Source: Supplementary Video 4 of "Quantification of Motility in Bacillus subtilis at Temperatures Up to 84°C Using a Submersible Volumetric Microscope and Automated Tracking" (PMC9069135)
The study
The authors submerge a digital holographic microscope in a heated water bath, record live Bacillus subtilis as the sample is warmed, and track individual cells to measure how they move at each temperature.

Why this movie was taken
It is one of a series of recordings at different sample temperatures, this one at 44 °C. Live, unlabelled type-strain cells (ATCC 6051) are suspended in motility medium in a chamber 1 mm deep. The grey image is a computed amplitude reconstruction, after background subtraction, of part of the field at a single depth, so objects above or below that plane are out of focus. There is no fluorescent marker. Single panel; 250 frames at 15 frames/s, about 17 s in all. Resolution is about 1 µm, enough to see single cells but not their internal structure. Scale bar 20 µm.

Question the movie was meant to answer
How do the cells in this volume move, if at all, at 44 °C, and can swimming be told apart from Brownian motion or drift?

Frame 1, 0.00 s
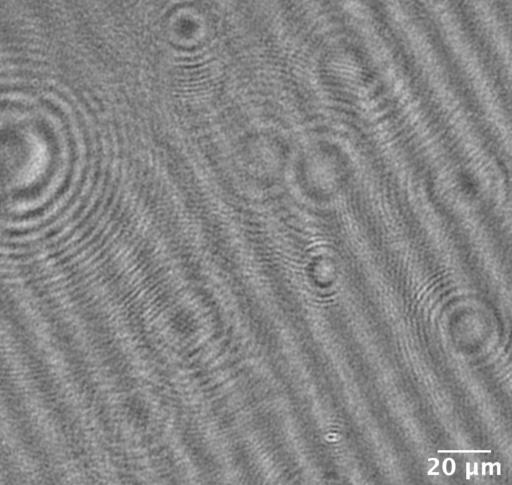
Bacillus subtilis is a rod a few micrometres long that swims with many flagella spread over its body. In each flagellum, ions flowing inward through membrane stator units (proton-driven MotAB, sodium-driven MotPS) turn a rotary motor at the base of a helical filament. When the filaments bundle, the cell runs, typically at tens of micrometres per second in other work; when the bundle loosens, it tumbles and reorients. Warming should thin the medium and speed the motors until heat damages the membrane, energy supply or motor proteins. At 44 °C the cells are above their usual culture temperature but within the species' growth range, so swimming is plausible. Brownian motion should move a cell this size only about a micrometre in a second, while drift should carry neighbours along together.

At this moment the cells are sparse and dispersed through the depth of the medium. One compact, cell-sized object lies close to the reconstructed plane, and several ring patterns of different widths mark cells or other particles above or below it. The large, strong pattern at the field edge could be a clump or debris. Flagella are too thin to resolve, and a single frame cannot show which objects are swimming; that needs their paths.

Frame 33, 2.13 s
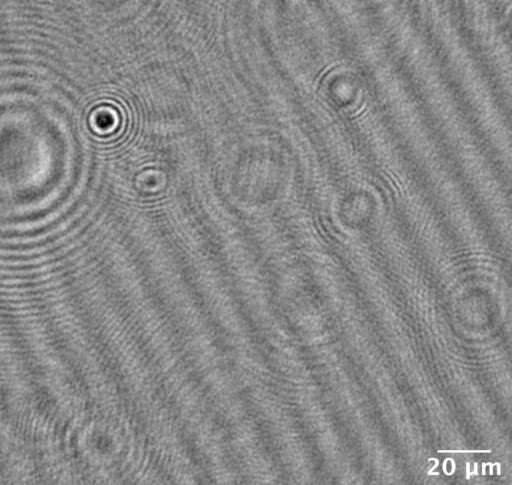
The cells are actively swimming, so at 44 °C at least some still have enough ion-motive force and working flagellar motors to drive directed runs. One cell crossed roughly 60 µm toward the right edge on a nearly straight path, about 30 µm/s. Another emerged beside the large edge pattern, turned and continued at roughly 40–50 µm/s, while a third swept round a broad curve and headed back across the field. These in-plane speeds are minimum estimates, far beyond Brownian displacement. The different headings, with the large pattern staying put, rule out shared drift as the main cause. That pattern is probably a clump or debris held in place.

The cell nearest the clump ran at over 30 µm/s for about a second, then made little lateral progress. It may have tumbled or turned along the depth axis; its changing rings suggest some depth change. The compact cell seen at the start was swimming too, and soon left the field. Flagellar bundling remains an inference.

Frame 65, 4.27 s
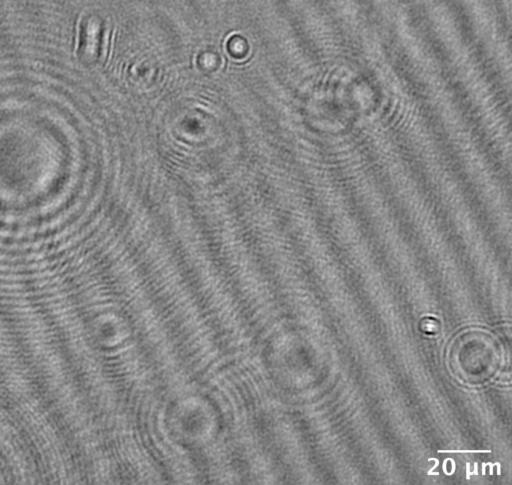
The cells keep alternating directed runs with reorientation, so their motors are still powered and switching or bundle rearrangement probably continues at 44 °C. The cell beside the clump gives a clear reversal. It backed about 13 µm toward the clump for half a second, turned round near 2.8 s, then ran away from it for more than 40 µm at roughly 55 µm/s and nearly stopped at about 3.6 s. Its rings kept nearly the same width throughout, so the turn and the later pause happened at one depth, as a tumble or a bundle re-forming at the other pole would produce.

Its neighbour ran away from the clump, then turned sharply back. The two passed close together, so their identities afterward are likely but not certain.

A newly arrived, in-focus rod swam up from the lower edge along a gentle curve at about 35–45 µm/s, its long axis roughly along its path. A much longer, out-of-focus rod entered from the upper edge near the end. Another cell crossed the upper field at about 25 µm/s while coming into focus, and one near the right edge moved more slowly. These differing courses again argue against drift; slow in-plane movement may hide swimming in depth.

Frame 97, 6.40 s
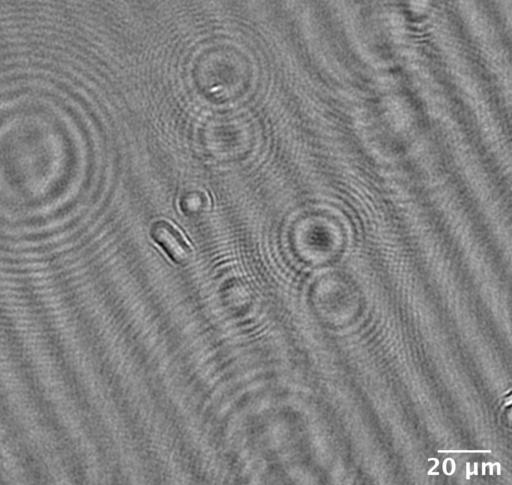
The population remains powered and motile, and this interval shows long smooth runs alongside a turn into depth. The long rod passing the clump kept roughly 36–43 µm/s for about 80 µm. It is slender and bowed, about 14 µm long where the compact in-focus cells are about 3–6 µm, so it is probably a filamentous cell or an undivided chain. Its long axis rotated with its gently curving path, as expected if a rear flagellar bundle was pushing it lengthwise. Its bow faced different sides in successive views, as expected if the body rolls against the turning bundle; such counter-rotation is known from other work (PMC10866024).

The rod that entered earlier from below continued along its arc, its rings broadening as it left the plane, while another cell passed it in nearly the opposite direction at about 40 µm/s. Drift cannot explain that.

A third cell ran toward the middle of the field at about 40 µm/s, nearly stopped laterally for half a second, then left at close to a right angle, regaining about 33 µm/s. Its rings widened during the stop by an amount equal to roughly 30 µm of depth, so it was probably swimming along the depth axis and not tumbling in place. Another cell slowed laterally as its pattern became rounder, probably because it tipped toward the depth axis rather than lost power.

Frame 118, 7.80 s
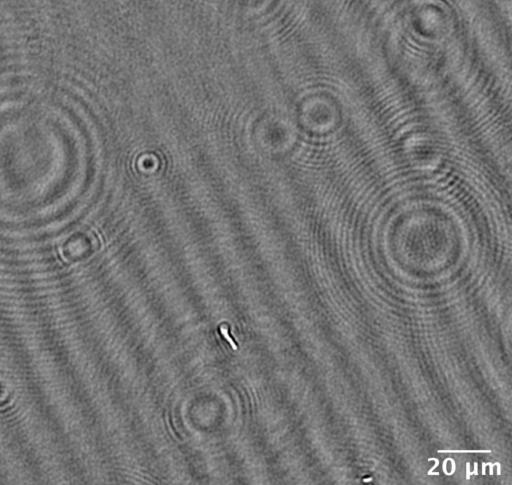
The population stays powered and keeps steering in three dimensions. The clearest turn is by the small cell near the clump. It ran down the field at about 50 µm/s, veered by roughly 100° at about 7.3 s, and left at a similar speed with no visible long pause. Its rings kept their width, so it stayed at one depth. Its flagella probably loosened and re-bundled within a fraction of a second, although the tumble itself is not resolved.

A cell in the upper field supports the earlier idea that lateral slowing need not mean lost power. Its in-plane speed fell from about 45 to below 10 µm/s while its short rod image became a dark spot ringed by widening fringes. The fringes put it roughly 35 µm out of the plane within about 0.6 s, so it had crossed focus and was swimming into depth, not pausing.

Another cell swept a smooth curve at about 40 µm/s, and the long rod that had passed the small cell came into focus at about 30 µm/s. Two cells on the right shared a heading, but others swam the opposite way, so bulk drift does not explain the motion.

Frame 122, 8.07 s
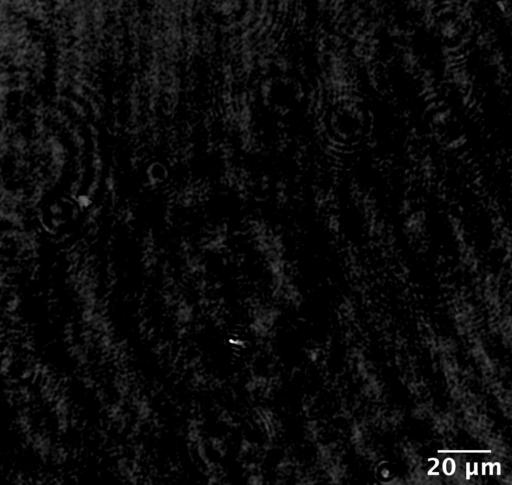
The cells are still powered and run independently. The cell beside the clump covered about 14 µm up the field (roughly 50 µm/s), while an out-of-focus cell low in the field ran the opposite way at similar speed. Two cells in the upper field diverged at about 40–55 µm/s. Shared drift cannot produce these paths. The whole-field darkening at the end is an imaging or normalisation change; the cells I can still follow remain on course.

The long rod, now in focus, did something different. It advanced only about 4 µm (around 15 µm/s) while its bowed image, about 10 µm long at first, swung through roughly 40° and shortened. That fits a bent body rolling as it tips out of the plane, so its slow lateral progress need not mean lost thrust. A partly loosened bundle during a tumble is also possible. At 15 frames/s, rapid rotation would be undersampled.

The cell thought to be end-on moved about 5 µm, mostly early in the interval, so it was not simply stalled.

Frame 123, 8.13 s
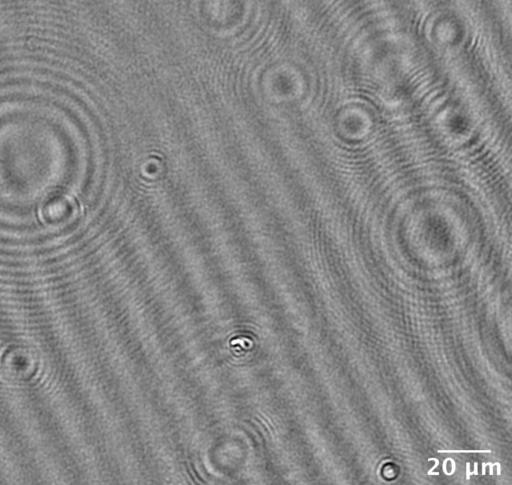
The cells look unchanged as swimmers across this single-frame step of about 0.07 s. Normal contrast has returned and shows the cells still in place, confirming that the darkening was an imaging or normalisation fault, not a loss of cells or power. The broad ring pattern on the right was therefore probably hidden in the dark frame rather than newly arrived.

The small cell to the right of the clump shifted about 2–3 µm up and toward the clump, as expected for a swimmer at roughly 40 µm/s, though clipping in the dark frame makes a one-frame speed approximate.

The in-focus rod moved by less than about 2 µm and now appears as a short, lobed arc. Its bent appearance thus persists under normal contrast, which fits a tilted or curved cell or a joined pair. A brief tumble remains possible, but its flagella and the pair's possible septum are unresolved, and the changed contrast prevents a reliable reading of rotation.

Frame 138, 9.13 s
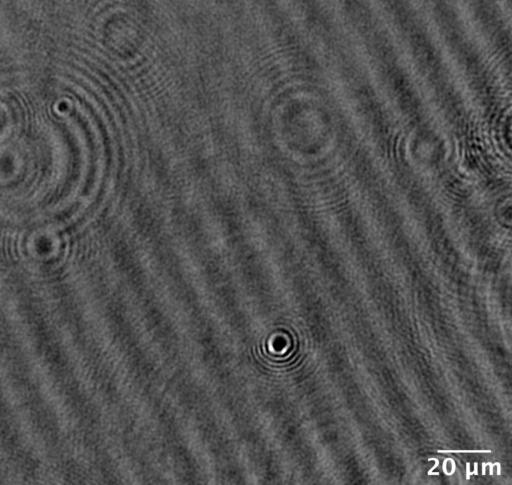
The cells remain powered, and the long rod turns from swimming in the plane to swimming in depth. It advanced about 14 µm laterally, at first near 20 µm/s, then by less than 1 µm in the last 0.2 s. Its image alternated between lobed, striped and round while its rings widened, by an amount equal to roughly 40 µm of depth in a second. It was therefore probably still under thrust, heading steeply out of the plane with its bowed body rolling; a poorly aligned bundle could add to the wobble. Its final round pattern is that expected of a rod seen end-on.

The small cell right of the clump ran about 40 µm in 0.8 s (50 µm/s), then slowed abruptly to roughly 10 µm/s. Its rings kept their width, so this looks like a real pause, perhaps a tumble starting. A lower-left cell instead curved smoothly up the field at about 46 µm/s. Two cells on the right approached on different headings and crossed in projection at similar speeds without obvious deflection, probably at different depths. Another cell moved left while its rings broadened, consistent with leaving the focal plane. Shared drift cannot explain these paths.

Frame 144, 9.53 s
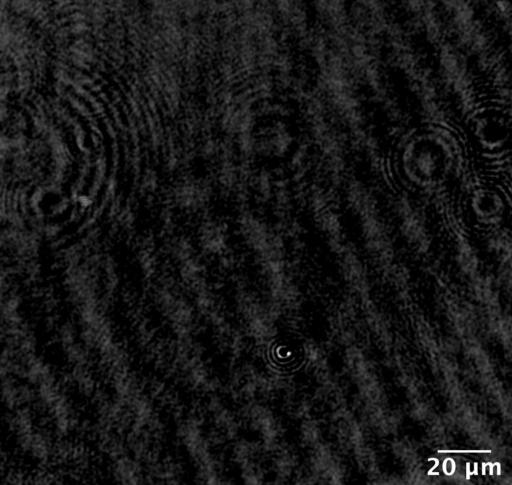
The cells are still powered, and two of them now seem to be trading sideways travel for motion in depth. The formerly wobbling rod jumped nearly 3 µm in the first 0.07 s, then advanced only about 2 µm. Its image stayed round while its rings and dark core shrank steadily, mostly at normal contrast. That favours a rod seen end-on and swimming back toward the focal plane over a stall, though a changing tilt could contribute. The small crescent at the end is partly a product of the darkening. A cell on the right drifted sideways at only about 10 µm/s while its partial fringes closed into strong circles, also fitting a rod tipping end-on.

The small cell beside the clump paused for only a moment, then ran down and away at roughly 40–50 µm/s, almost opposite to the heading on which it arrived, so its motors had not failed. The lower-left cell meanwhile held about 40 µm/s in the opposite direction, which again excludes drift. Two cells moving in from the right edge swam inward at about 20–30 µm/s. The final darkening repeats the earlier imaging fault.

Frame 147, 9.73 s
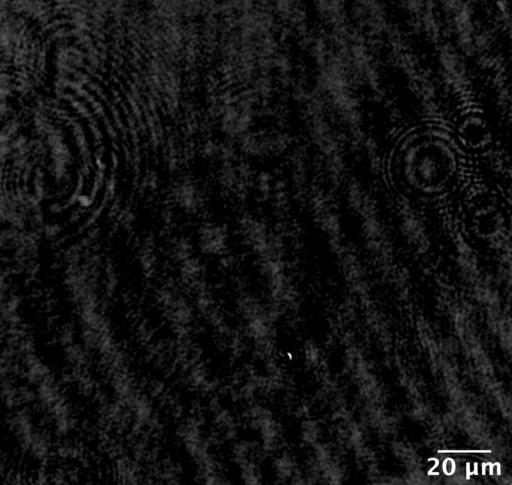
The cells are still powered, and the formerly wobbling rod reaches the focal plane. Its ring and crescent shrank over 0.2 s into one compact, cell-sized bright spot, while it shifted sideways by no more than about 2 µm. This is what an end-on cell swimming along the depth axis should do on reaching focus. Every frame here is darkened, though, and clipping exaggerates the shrinkage, so its speed in depth cannot be read from it.

The two cells that entered from the right now part ways: one continued inward at about 30 µm/s as its rings tightened, probably nearing the plane, while the other moved down the field at a similar speed as its rings broadened, probably leaving it. The suspected end-on cell beside them moved only about 1–2 µm, so drift cannot explain either path.

The small cell by the clump advanced about 9 µm and sharpened. A bright speck below it sits in the same place in every dark frame and is a fixed image defect, not a cell. The lower-left cell was lost among the clump's fringes.

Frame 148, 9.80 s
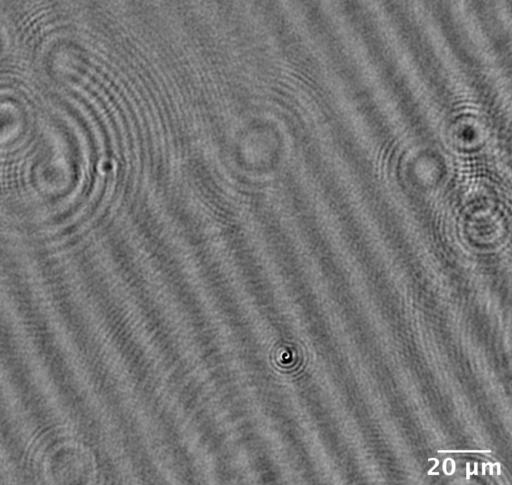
The cells show no real change in swimming over this single-frame step of about 0.07 s. Broad, faint rings in the mid-upper field were already present before the darkening, so the dark frames had only weakened them. Rings at the lower left are probably another cell well out of the plane.

The formerly wobbling rod moved sideways by about 1 µm or less, and normal contrast shows a comma-shaped core inside tight rings. Those rings are much tighter than half a second earlier at similar contrast, so the rod really is close to the plane. The comma fits a bent rod seen nearly end-on, though a slow, tilted rod remains possible.

On the right, one swimmer moved about 2–3 µm inward and its neighbour a similar distance down the field, both consistent with their earlier courses at 30–40 µm/s. Beside the clump, the small cell is clear again, about 3 µm farther along its course.

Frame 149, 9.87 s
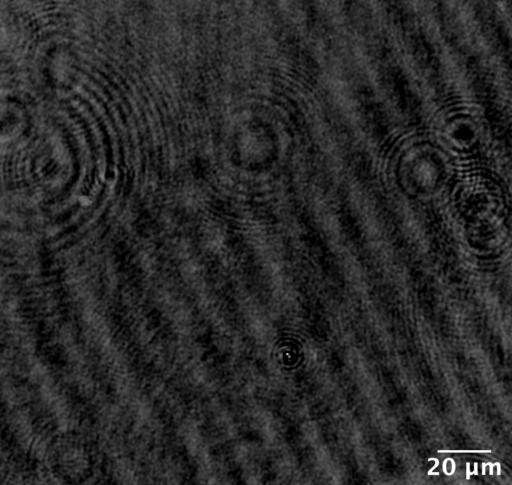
The cells show no resolvable change in swimming over this single-frame step of about 0.07 s; the renewed darkening is the same imaging fault, not a physiological response. On the right, the cell that had been swimming inward moved about 2 µm farther, consistent with its earlier course at roughly 30 µm/s. The suspected end-on cell beside it shifted only about 1–1.5 µm, and the third cell's overlapping fringes are too broken up to locate.

The formerly wobbling rod moved about 1 µm the opposite way, a step too small to separate swimming from jitter or Brownian motion. Its comma-shaped core now looks like bright specks, but altered contrast could cause that, so it says nothing firm about tilt or depth.

Beside the clump, the small swimmer lies about 3 µm farther down, as expected at 40–50 µm/s. The bright speck below it is the fixed defect of the other dark frames. The broad mid-upper and lower-left rings stay faintly visible, so their cells have not left.

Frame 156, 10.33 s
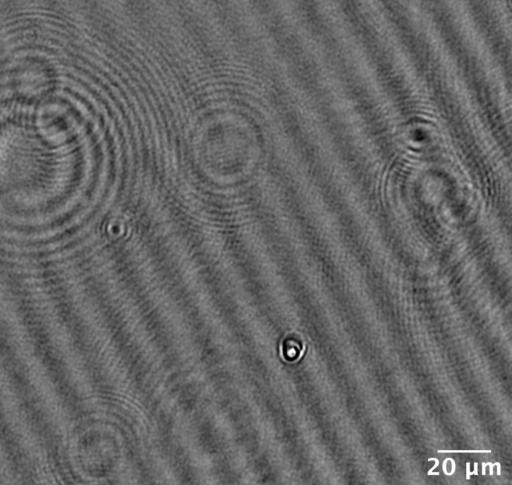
The population is still swimming under its own power, and the formerly wobbling rod has passed through the focal plane. It shifted only about 2 µm sideways in 0.47 s, but its tight rings reopened and its core changed from dark to bright inside a dark ring. This contrast reversal is expected when an object crosses focus. By the end the ring width puts it roughly 20 µm beyond the plane, so it was most likely swimming end-on along the depth axis. A poorly formed bundle could still have slowed it, but it need not have lost headway.

The small cell left the clump's fringes at about 45 µm/s, with no sign of a pause, although three nearly blank frames interrupt its track. On the right, the inward swimmer covered about 16 µm (35 µm/s), passing the suspected end-on cell in projection. That second cell moved sideways at only about 10–15 µm/s as its rings broadened, consistent with leaving the plane.

The broad mid-upper and lower-left ring patterns moved in opposite directions at 20–25 µm/s, so they are probably deep-lying swimmers, and shared drift cannot explain them.

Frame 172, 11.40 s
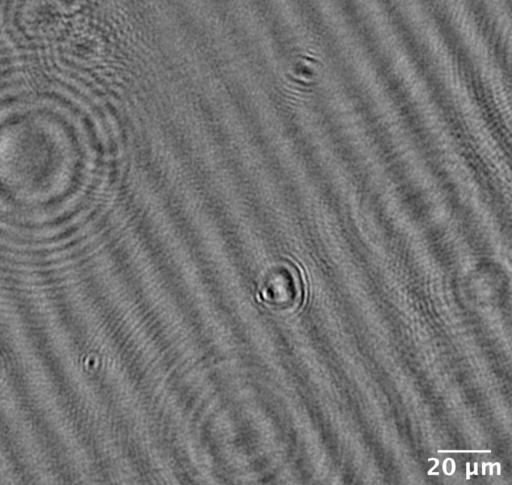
The formerly wobbling rod swings from the depth axis toward the plane. It covered about 23 µm up the field, its lateral speed rising from roughly 15 to 30 µm/s, while its rings widened by an amount equal to about 50 µm of depth. Together these give roughly 50–55 µm/s, so its thrust was good and its earlier small sideways progress mostly reflected swimming end-on. Its image was two-lobed around 10.7–10.9 s, then lopsided, with the tight fringes appearing now on one side and now on the other. That fits a bent body rolling as it swims.

Other cells made long runs without visible tumbles. The small cell that left the clump held about 48 µm/s for 50 µm, and the inward swimmer crossed the upper field at a similar average speed. Two cells on the right headed the opposite way at about 30–40 µm/s, one leaving the field. Two more emerged from the clump's fringes and swam up and away, while the deep mid-upper cell ran toward the clump as its rings tightened, probably nearing focus. Such varied headings again exclude shared drift.

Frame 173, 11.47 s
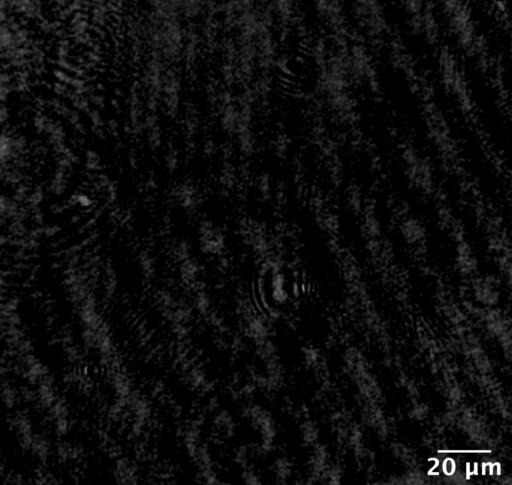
The cells show no resolvable change in swimming over this single-frame step of about 0.07 s; the darkening is the recurring imaging fault, not a loss of power at 44 °C. The small cell that left the clump moved about 3 µm farther down the field, and the upper-field swimmer moved about 3 µm toward the clump side. Both steps fit runs at roughly 40–50 µm/s, and their different headings again argue against shared drift.

The formerly wobbling rod shows no clear advance. Its rings now appear as broken arcs and stripes around an elongated core, but clipped contrast could produce this, so neither a new stall nor a tilt can be claimed.

The compact bright spot among the clump's fringes lies exactly where it did in the earlier dark frames, so it is a fixed image defect and not an arriving cell.

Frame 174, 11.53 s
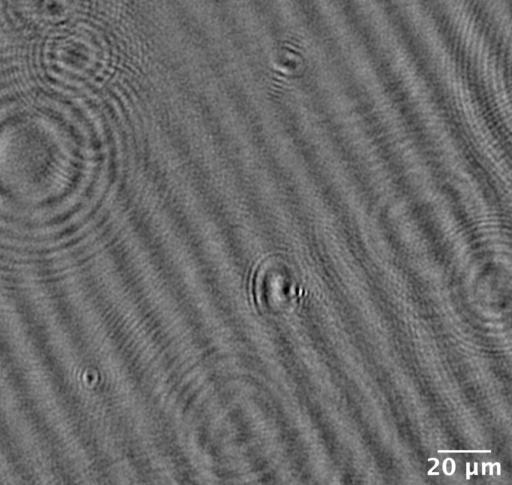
The cells remain on course across this single-frame step of about 0.07 s, and normal contrast again confirms that the darkening was an imaging fault. The small cell that left the clump moved nearly 3 µm farther down the field, and the upper-field swimmer moved about 3 µm up and toward the clump. Both fit continued runs at roughly 40–50 µm/s on different headings.

The formerly wobbling rod still shows no clear advance. Its lopsided pattern persists without clipping, but the tight, strong fringes now lie on the opposite side from where they were just before the dark frame. A bent rod that has rolled about its long axis would look like this; a separate cell lying over it would not be expected to swap sides so fast.

The deep swimmer that was approaching the clump is now lost among its right-hand fringes. The ring pattern just above the clump is one of the two cells that emerged from those fringes about a second earlier. Broad rings at the right edge and low in the field are likely deep cells hidden by the dark frame.

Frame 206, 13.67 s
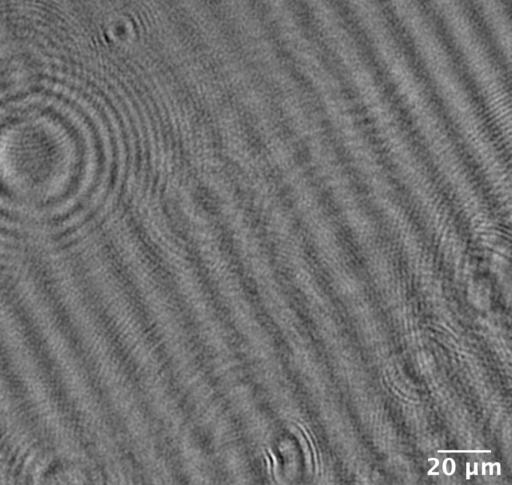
The formerly wobbling rod reverses direction and then swims at full speed. It had been heading up the field, but after its hesitation near 11.5 s it ran down it, rising from about 25 to 40 µm/s. Its rings, which had been widening, tightened again, so the reversal was in depth as well as in the plane. It made only about 3–4 µm around 12.6–12.9 s, then resumed almost the same lateral heading at about 40 µm/s while its rings slowly widened. Its elongated pattern lay along this path, as expected of a rod pushed lengthwise, and its bend kept changing sides, as expected of a rolling body. The turnaround could be a tumble or the bundle re-forming at the other pole; in other work, E. coli cells reverse head-to-tail even without motor switching (PMC7326100). The later stall fits brief bundle loosening with a small change of course.

A deep swimmer passed it going up the field at about 40 µm/s, and another entered from the lower right at 45–50 µm/s, ruling out shared drift. The small lower-left cell left the field as its rings broadened. The upper-field swimmer ran steadily to the top edge; its fringes stayed along the edge until it turned back near 13.4 s, so the cell now near there is probably the same one.

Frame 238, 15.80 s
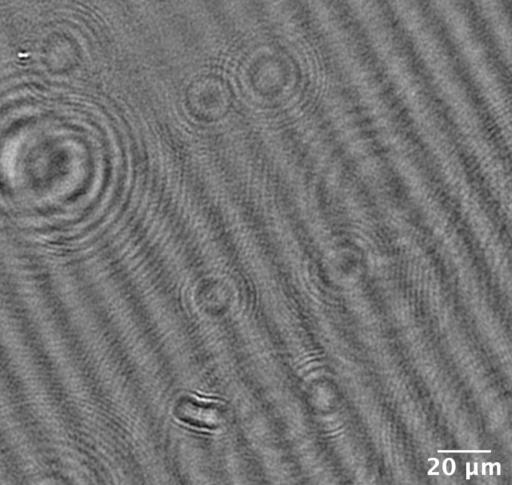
The rod that had wobbled now shows the clearest reversal so far, so its motors still deliver full thrust. Near the lower edge, it made little net progress for about 0.3 s as its axis swung round, then ran up and toward the clump side at about 40–50 µm/s. By 15.47 s it was back where it had been 0.4 s earlier, and it then retraced its path at about 39 µm/s with its elongated pattern still nearly parallel to it. Its rings tightened on the outward leg and widened again on the return, so it retraced its path in depth too. This strengthens the idea of a bundle re-forming at the opposite pole, though the flagella are unseen.

The small upper cell slowed from about 50 to 12 µm/s, turned roughly 120°, then ran at about 30 µm/s. Its rings tightened into a compact bright spot, consistent with swimming into focus. Another cell swept a long arc at 40–55 µm/s without a visible stop.

Several cells shared a heading toward the clump side, but the reversing rod and a deep cell above the clump moved the other way, so drift cannot explain it. The clump's altered core may be an overlapping cell.

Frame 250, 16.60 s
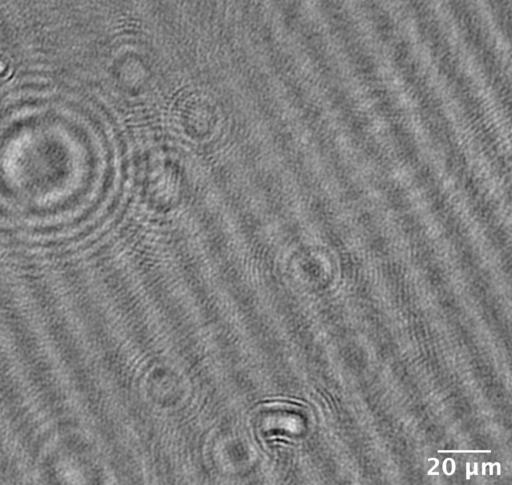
The cells are still powered at the end of the recording, so 44 °C did not visibly stop swimming within 17 s. The rod that had reversed kept its new heading for another 32 µm at about 40 µm/s, with its pattern nearly parallel to its path. This matches its earlier speed the other way, as expected if its bundle works equally well from either pole, though the flagella remain unseen.

A cell right of centre ran about 12 µm, then made only about 5 µm of lateral progress over 0.5 s. It probably tumbled or turned into depth. The small cell near the left edge slowed to about 11 µm/s as its bright spot became a round, ringed pattern, fitting a tilt or defocus as well as a pause.

Two upper cells swam down and toward the clump at about 40–45 µm/s, while the rod and a deep cell above the clump went the opposite way laterally, excluding shared drift. The clump's core is round again, supporting a cell having overlapped it. Another cell's pattern merged with the rod's, so its later path is uncertain.

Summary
*B. subtilis* swims when ion-driven motors rotate flagella that bundle behind the rod; in other work, loosening the bundle causes a tumble. The cells ran in directed paths from the first interval (by 2.13 s) to the end (16.60 s), mostly at 25–50 µm/s in projection, so flagellar power persisted at 44 °C. Some turned sharply (about 100° near 7.3 s) or reversed (near 2.8 and 9.1 s), while others curved smoothly.

One rod, followed from about 4 s, is bowed and about 14 µm long, several times the compact cells. Its apparent wobbling and slow progress (8–10.3 s) were mostly an excursion in depth: judged by its rings, it left the focal plane by roughly 40 µm, came back through it near 9.7–10.1 s, and went on. It then reversed near 11.5 and 15.2 s and still swam at about 40 µm/s (16.60 s).

The clump shifted about 8 µm in all. The darkenings are imaging faults, and the bright speck beside the clump in them is a fixed defect.

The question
The movie clearly answers whether cells swim at 44 °C: they do. Cells covered tens of micrometres within seconds, far beyond Brownian displacement. Differing headings exclude one shared drift, but in the paper's killed-cell control at 84 °C, cells drift at up to about 20 µm/s, in opposite directions at different depths. The stronger evidence here is that single cells stop, turn and retrace their paths (intervals ending 4.27, 7.80, 9.53 and 15.80 s). The clump's shift averages about 0.5 µm/s.

How cells move through the volume is answered only partly. One plane gives minimum speeds; ring width and core contrast give approximate depth, enough to show that some lateral stops were swimming in depth (6.40, 7.80 s) and others real pauses (4.27, 9.13 s). Cells leave the field, and dark frames (8.07, 9.53–9.73, 9.87–10.13, 11.47 s) interrupt tracks. Motile fraction, tumble rate and the effect of temperature cannot be determined here.

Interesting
1. The long rod reversed and retraced its path, in the plane and in depth, at about 39 µm/s (15.80–16.60 s). Its bundle may have re-formed at the opposite pole; *E. coli* can reverse without motor switching (PMC7326100). I am confident of the reversal but not of the mechanism. Fluorescent flagella with 3D tracking would test it, using cells locked in smooth swimming. A *cheY* deletion would not serve, because it makes *B. subtilis* tumble exclusively (PMC340952).

2. The rod's bend changed sides repeatedly, probably because a permanently bent body rolls against its bundle. It could be a filament or an undivided chain. Confidence is high for the bend, moderate for rolling, and low for filament versus chain. Faster imaging with membrane dye would show septa and the roll rate.

3. Smooth runs coexisted with abrupt turns. This could reflect differences between cells in flagellar number or chemotactic signalling, or simply chance over 17 s. Confidence is low. Long 3D tracks of many cells, compared across temperatures and with flagellar counts, would distinguish these.

